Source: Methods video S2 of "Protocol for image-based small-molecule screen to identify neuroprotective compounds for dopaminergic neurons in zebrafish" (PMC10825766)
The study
A protocol for screening compounds in living zebrafish larvae. Dopaminergic neurons carry nitroreductase-mCherry (Tg[fuguth:gal4-uas:GFP; uas-NTRmCherry]); they are imaged on a confocal before and after treatment with a neurotoxic chemical plus test compounds.

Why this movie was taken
To demonstrate the embedding step, before any imaging or compound treatment. A 5 days post fertilization larva, raised in PTU and anaesthetised with tricaine, has been moved into a flat-bottom 96-well plate, one larva per well, in about 40 µl of 1.2% low melting point agarose that has not yet set. The experimenter adjusts it by hand with a fine probe (0.25 mm tip listed). The protocol calls for dorsal-down larvae because the microscope is inverted. Single view, apparently ordinary light through a stereo microscope; no fluorescence is evident. No scale bar, clock or playback speed is given.

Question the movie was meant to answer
How is the larva handled in the agarose, and how do the position and orientation of its head and trunk change, if at all?

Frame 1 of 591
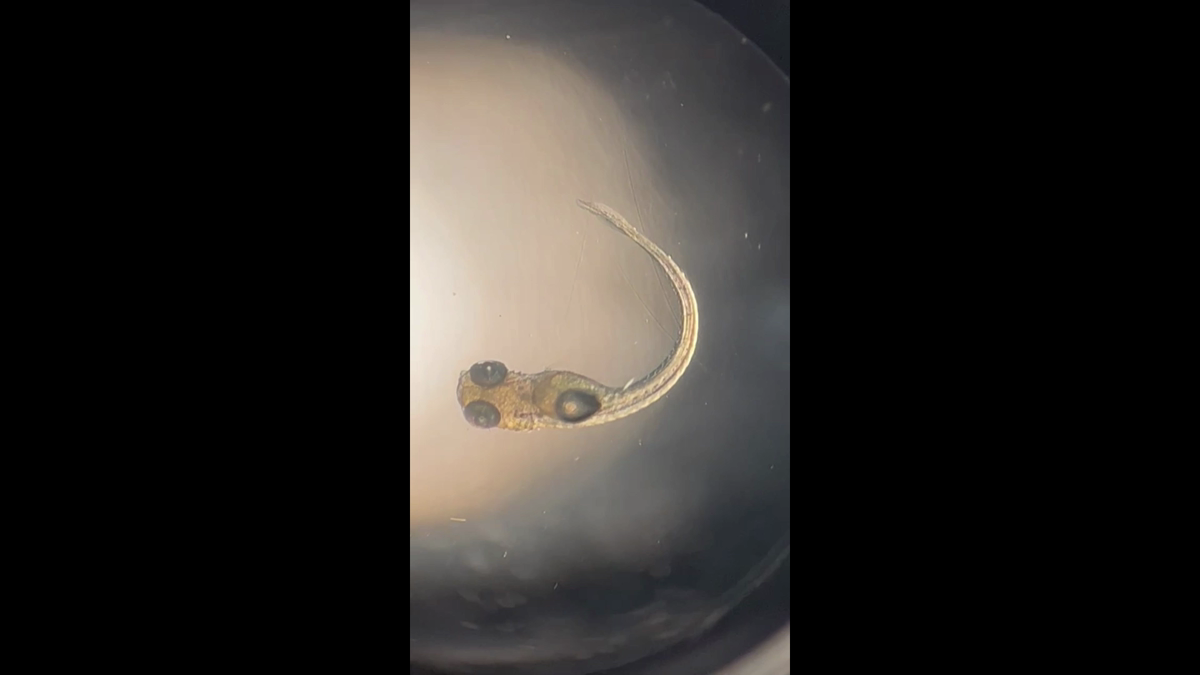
The system is a 5-day zebrafish larva, whose forebrain dopaminergic neurons are the eventual target. In this line they express nitroreductase-mCherry, and nitroreductase converts a prodrug into a toxic product inside the cells that make it. None of that is visible here. This step only sets the body's pose: an inverted objective sees the brain only when the top of the head is down and the dark eyes are out of the way, and in earlier work only about 42% of larvae sinking in flat-bottom wells landed like that unaided (PMC5061318). Tricaine blocks voltage-gated sodium channels, mainly in neurons at usual doses, so muscle rests because its nerves are silent (PMC4121177), and the larva should stay where it is placed until the agarose gels.

The larva has a well-formed head, trunk and tail and an air-filled swim bladder, which shows as a dark-rimmed, refractile bubble. The trunk carries little dark pigment, as expected after PTU, while the eyes remain dark. Both eyes flank the head, so it is seen roughly along its dorsoventral axis, though this frame alone does not settle which surface faces down. The gut bulges toward the inside of the tail's curve, the swim bladder sits against the opposite flank, and the tail fin shows a broad, rounded face, so the trunk and tail are rolled partly onto their side. The deep tail curve is probably a passive posture left by transfer into the gel, though residual muscle tone or a fixed body curvature could look the same. No probe is in view yet.

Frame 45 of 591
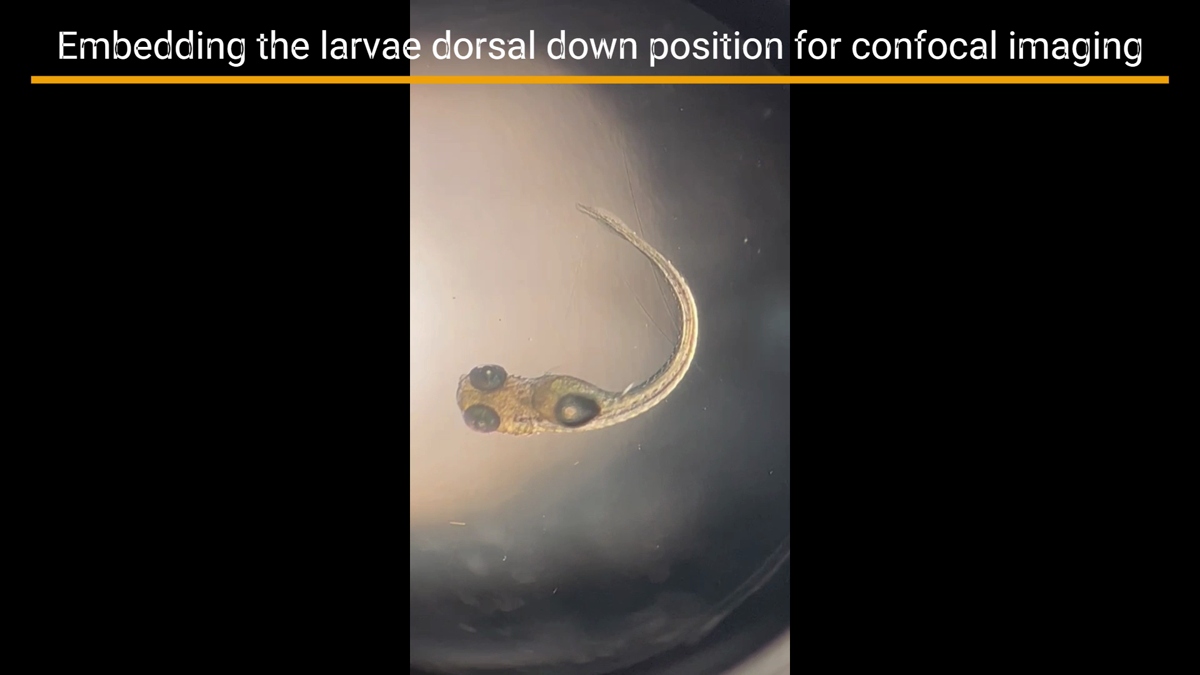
The larva stays still, as expected if tricaine is keeping its sensory and motor circuits from firing, so that no command reaches the trunk muscle. The head, swim bladder and deep tail curve keep the same relation to one another, and the slight displacement is shared by specks in the gel, so the view shifted, not the animal. No twitch or swimming stroke appears, and no probe has entered. Still agarose around an untouched animal could give the same picture, so this does not test how deep the anaesthesia is.

The tail holding its bend without flicking makes an active swimming or escape contraction unlikely, and it fits the passive posture suggested earlier, though a fixed curvature remains possible. The trunk still looks partly rolled. The caption that appears names dorsal down as the goal, but it does not show that the larva has reached that pose. Heartbeat and blood flow cannot be made out at this scale.

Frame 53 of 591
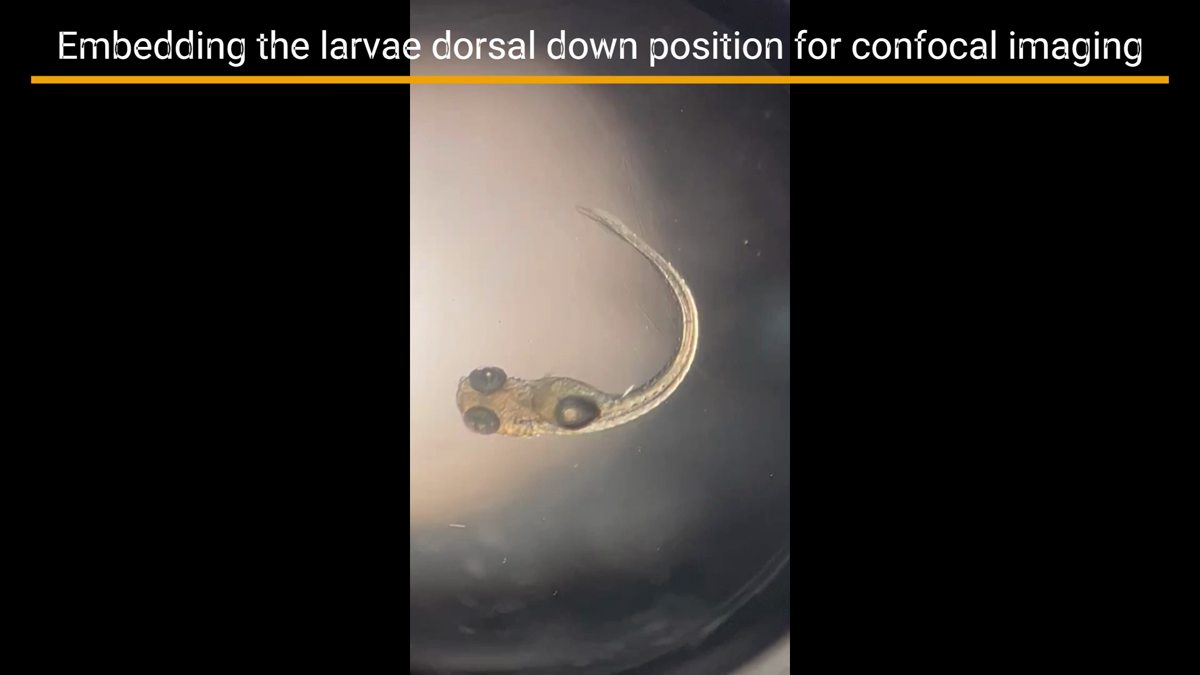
The larva remains motionless, consistent with tricaine still suppressing its motor output. The eyes, swim bladder and tail bend keep the same relation to one another, and the slight displacement is again shared by specks in the agarose. The trunk therefore has neither rolled nor straightened, and the swim bladder still sits off the midline.

The scene darkens briefly and recovers while the body stays still. Awake larvae of about this age can answer a sudden loss of light with a large turning bend, but this dimming is mild and may be only a camera exposure change or a passing shadow. The lack of response is therefore weak evidence for anaesthesia. Such a short interval also says little about whether the agarose has begun to set. With no probe in contact, neither the larva's muscle tone nor its freedom to be turned has been tested.

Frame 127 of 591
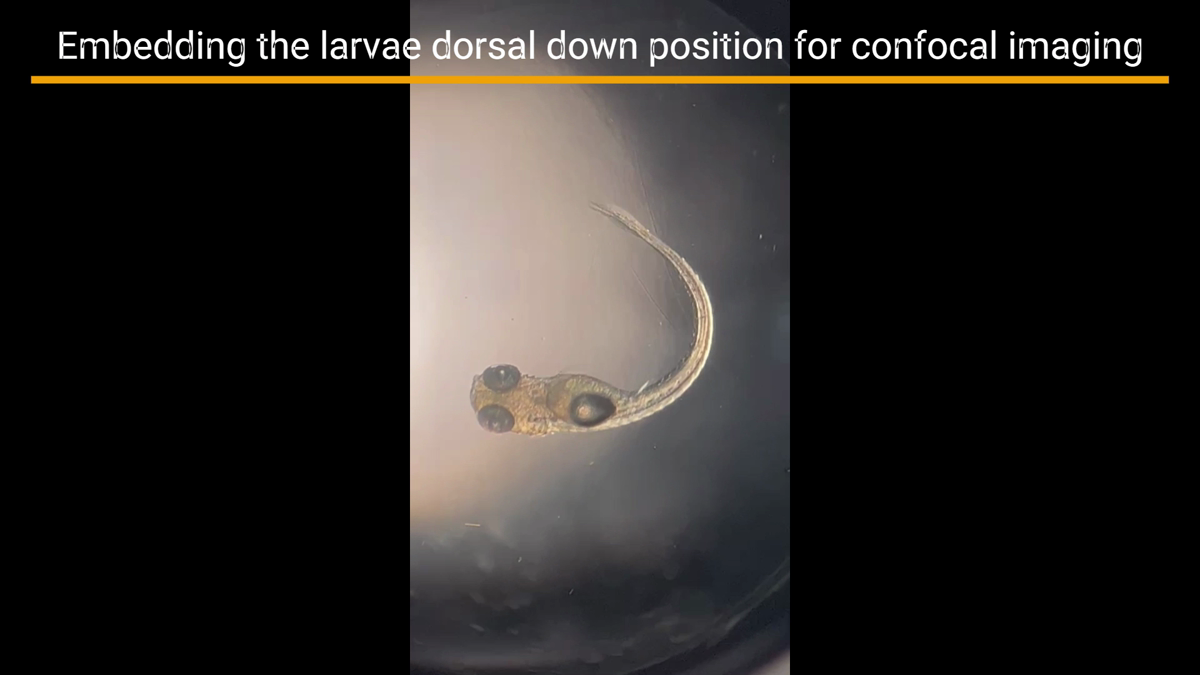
The larva did not visibly change. It stays limp and unresponsive under tricaine, with no tail flick, eye turn or trunk bend. The shift in its position is shared by specks in the agarose, so the view moved again.

This longer stillness adds a mechanical point. Anaesthetised fish lose the reflexes and fin movements that keep them upright, and in larvae the gas-filled swim bladder can then tip the body onto its side or back. Here the swim bladder keeps the same off-midline place relative to both eyes and the gut, so the trunk is not slowly rolling. The body is probably at passive rest, supported by the well bottom or by viscous agarose, though the gel could also be starting to set. Nothing has touched the larva yet, so these cannot be separated, and the trunk remains partly rolled.

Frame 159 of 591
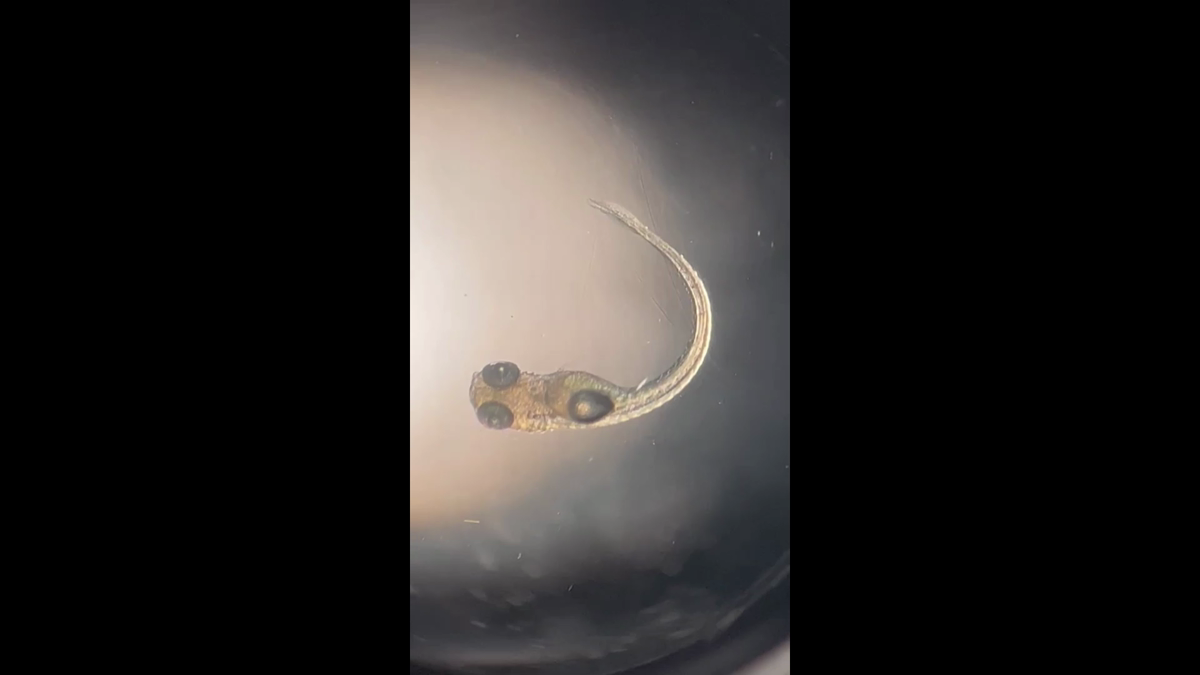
The larva did not visibly change. Its eyes, swim bladder and tail bend keep the same relation to one another, so the trunk is still partly rolled and has not been brought closer to dorsal down.

A soft-edged shadow sweeps in over the tail tip and the gel inside the curve, then withdraws, probably the experimenter's hand or tool crossing the light path, though no probe can be made out. The larva gives no tail flick or trunk bend. The area around the eyes stays bright, so the retina may have received little of this dimming, and the lack of a response says little about anaesthetic depth. Touch would be a stronger test, because it excites sensory neurons in the skin that can trigger an escape bend through hindbrain and spinal circuits. In other larvae a standard dose of tricaine abolished the response to a tail tap within about half a minute (PMC8996001). Specks in the agarose hold their places around the body, so nothing appears to have stirred the gel yet.

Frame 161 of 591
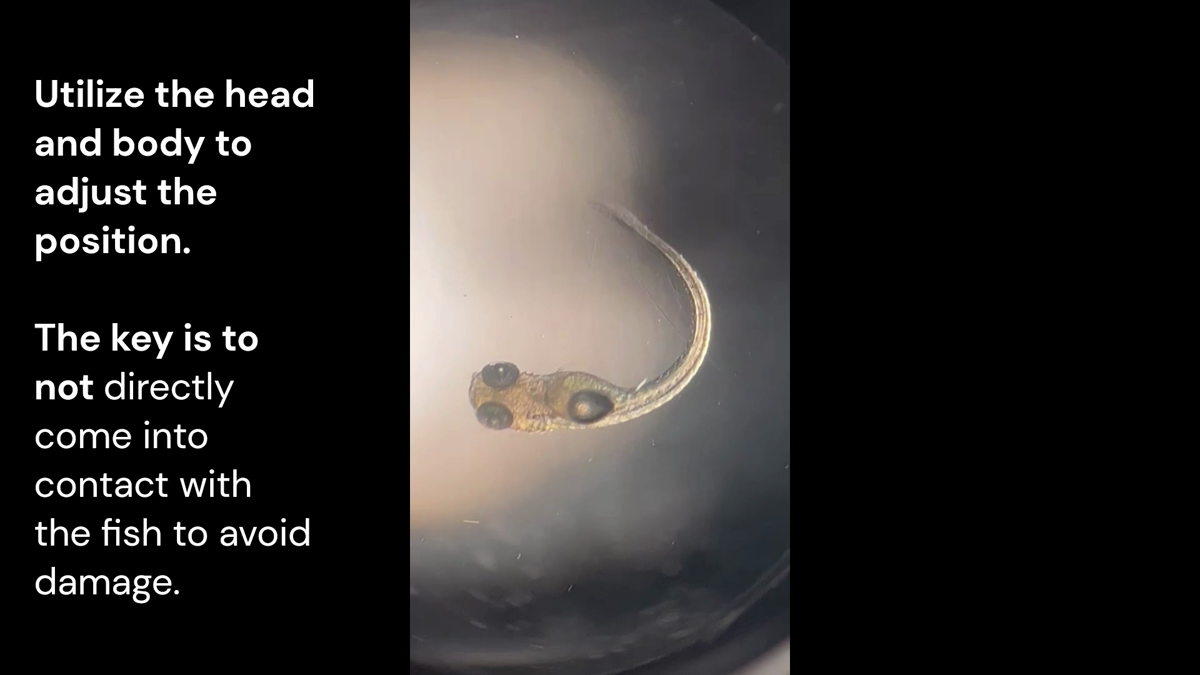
The larva did not visibly change, and nothing has yet begun to turn it. The eyes, swim bladder and tail bend keep their relation, so the trunk remains partly rolled. The shadow returns over the tail tip, which fades because it loses contrast against the dimmer background, not because the tail has flicked.

The caption that appears asks for adjustment through the head and body without direct contact, so the touch test raised earlier may never be made cleanly. Moving the surrounding agarose could work instead: while unset, it is viscous enough to drag a limp body along, spreading force over the skin. This matters because larval epidermis at this age is only about two cells thick. In other zebrafish work, even small wounds to it draw in neutrophils and macrophages, and such injury could probably complicate a neuroprotection readout. Specks around the larva hold their places, so no such flow is visible yet.

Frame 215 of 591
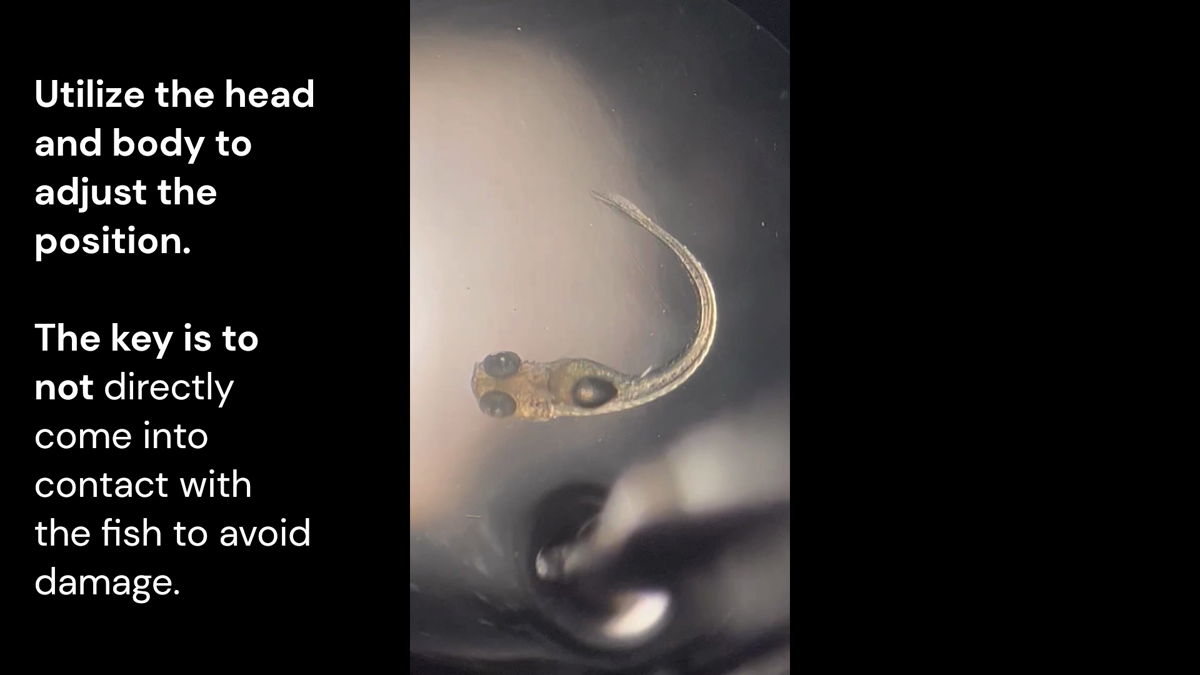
The larva still makes no movement of its own as the probe comes down into the agarose on the side of the body away from the curled tail. The tip remains clear of the skin, so touch-sensitive neurons have not been tested directly. Any pressure carried through the agarose is a milder stimulus, and the absence of a flick or bend fits tricaine without proving its depth.

Dark rings form around the tip and travel with it, probably a curved meniscus where it deforms the surface. This suggests that the agarose there is still fluid, which makes setting less likely as the reason for the earlier stillness. As the tip nears, the trunk and head seem to sit slightly farther from a nearby speck. A limp body pushed by displaced agarose could explain this, but so could refraction through the distorted surface. The swim bladder remains off the midline, so the trunk has not clearly rolled toward dorsal down.

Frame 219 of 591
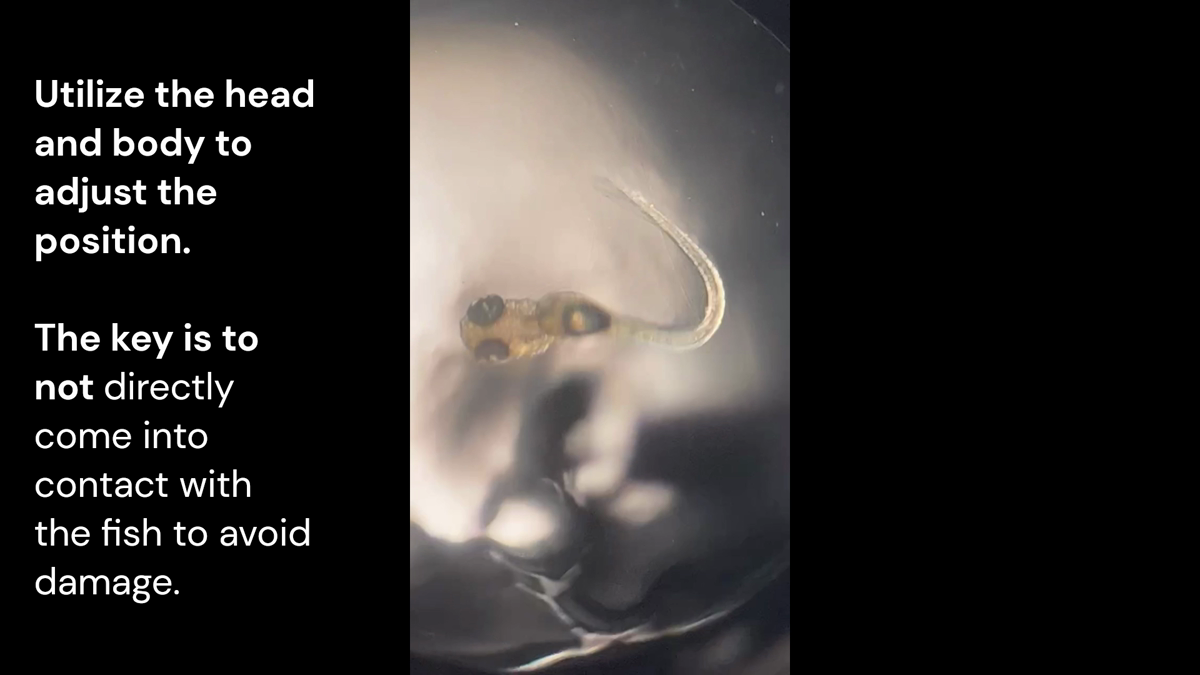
The limp larva is now probably being carried by agarose pushed ahead of the probe. The head and trunk move toward the tail's side in small steps and then a larger one, while distant specks hardly shift, so this is not just the view moving. The trunk also swings slightly, carrying the swim bladder farther than the head. The tail tip lags, probably held by viscous drag, so the bend appears to tighten behind the trunk. This weakens the idea of a rigid, fixed curvature and suggests a flexible notochord and relaxed muscle.

The displacement follows the probe's advance, with no separate flick, so passive transport fits better than an escape bend. The liquid surface visibly breaks up around the probe, supporting still-fluid agarose, but refraction there could exaggerate the bend. Skin contact cannot be made out. The eye nearest the probe looks partly cut off, but blur and glare prevent calling this a roll, and dorsal down is not yet evident.

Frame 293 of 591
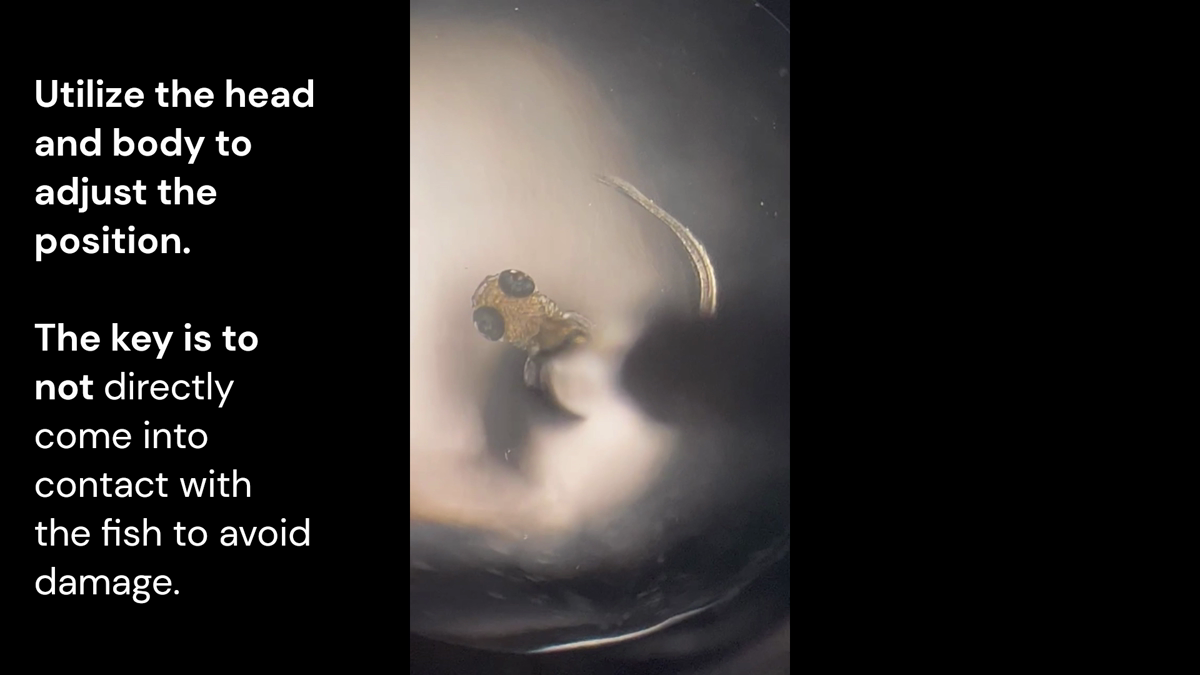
The limp larva is being swung round and rolled toward level: its head pivots toward the tail's side by about 40°, most clearly in the second half of the interval, and the trunk turns with it by somewhat less. The probe now works beside and above the trunk, while the tail tip and distant specks hardly shift. The front of the body therefore turns relative to the tail, fitting torque carried by fluid agarose or by a push on the trunk. Direct contact is hidden by the probe and its meniscus.

The turn is not only yaw. As the gut's one-sided bulge shrinks, a pectoral fin shows on each flank and the swim bladder, exposed when the probe lifts, lies centred between them. The eyes also move about a tenth farther apart without lengthening, and their lenses now sit at the outer edges, as expected if a tilted head has levelled. The nearer eye soon reappears whole, so its earlier cut-off look was optical. Level could still mean dorsal up or dorsal down.

The head swings back little if at all when the probe lifts, and the tail gives no flick despite this stronger mechanical stimulus, strengthening the case for effective tricaine anaesthesia, although small trunk contractions could be hidden.

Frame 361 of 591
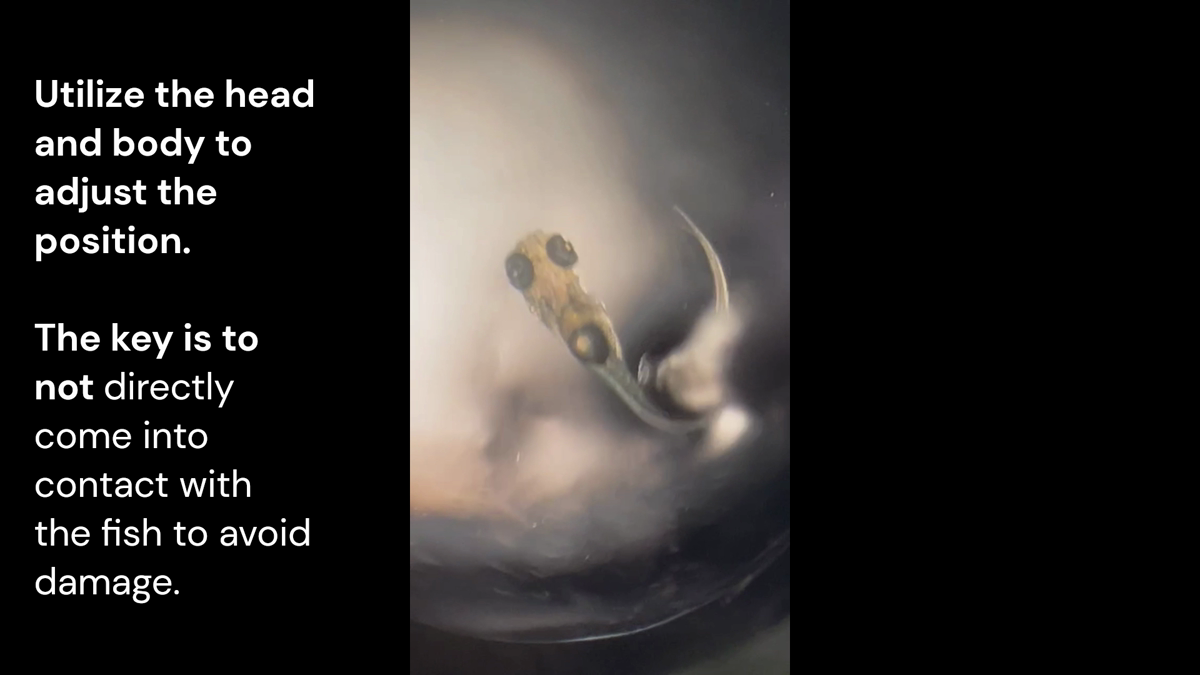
The limp larva is being unbent from the tail end. The probe first swings the head farther toward the tail's side, by roughly another half right angle; as it lifts away, the head swings back by about 15°. Elastic recoil of the body or drag from the withdrawing meniscus could explain this better than a muscle twitch, as no tail stroke follows. The probe then works inside the tail's curve: the trunk and front of the tail straighten behind a head that turns little, while the remaining bend sharpens beside the probe. A tail that folds locally shows a flexible notochord flanked by muscle that its nerves are not driving, though it does not rule out a curved resting shape. The agarose is evidently still fluid, and contact remains hidden by glare.

The eyes keep the wider spacing they reached during the last push, so the head stays near level. The tail fin showed its broad face early in the interval but looks narrow by the end, probably because the tail has rolled toward edge-on, though the dark meniscus may hide its thin membrane. Both eyes remain paired, but that symmetry would suit either dorsal up or dorsal down, leaving the target pose unconfirmed.

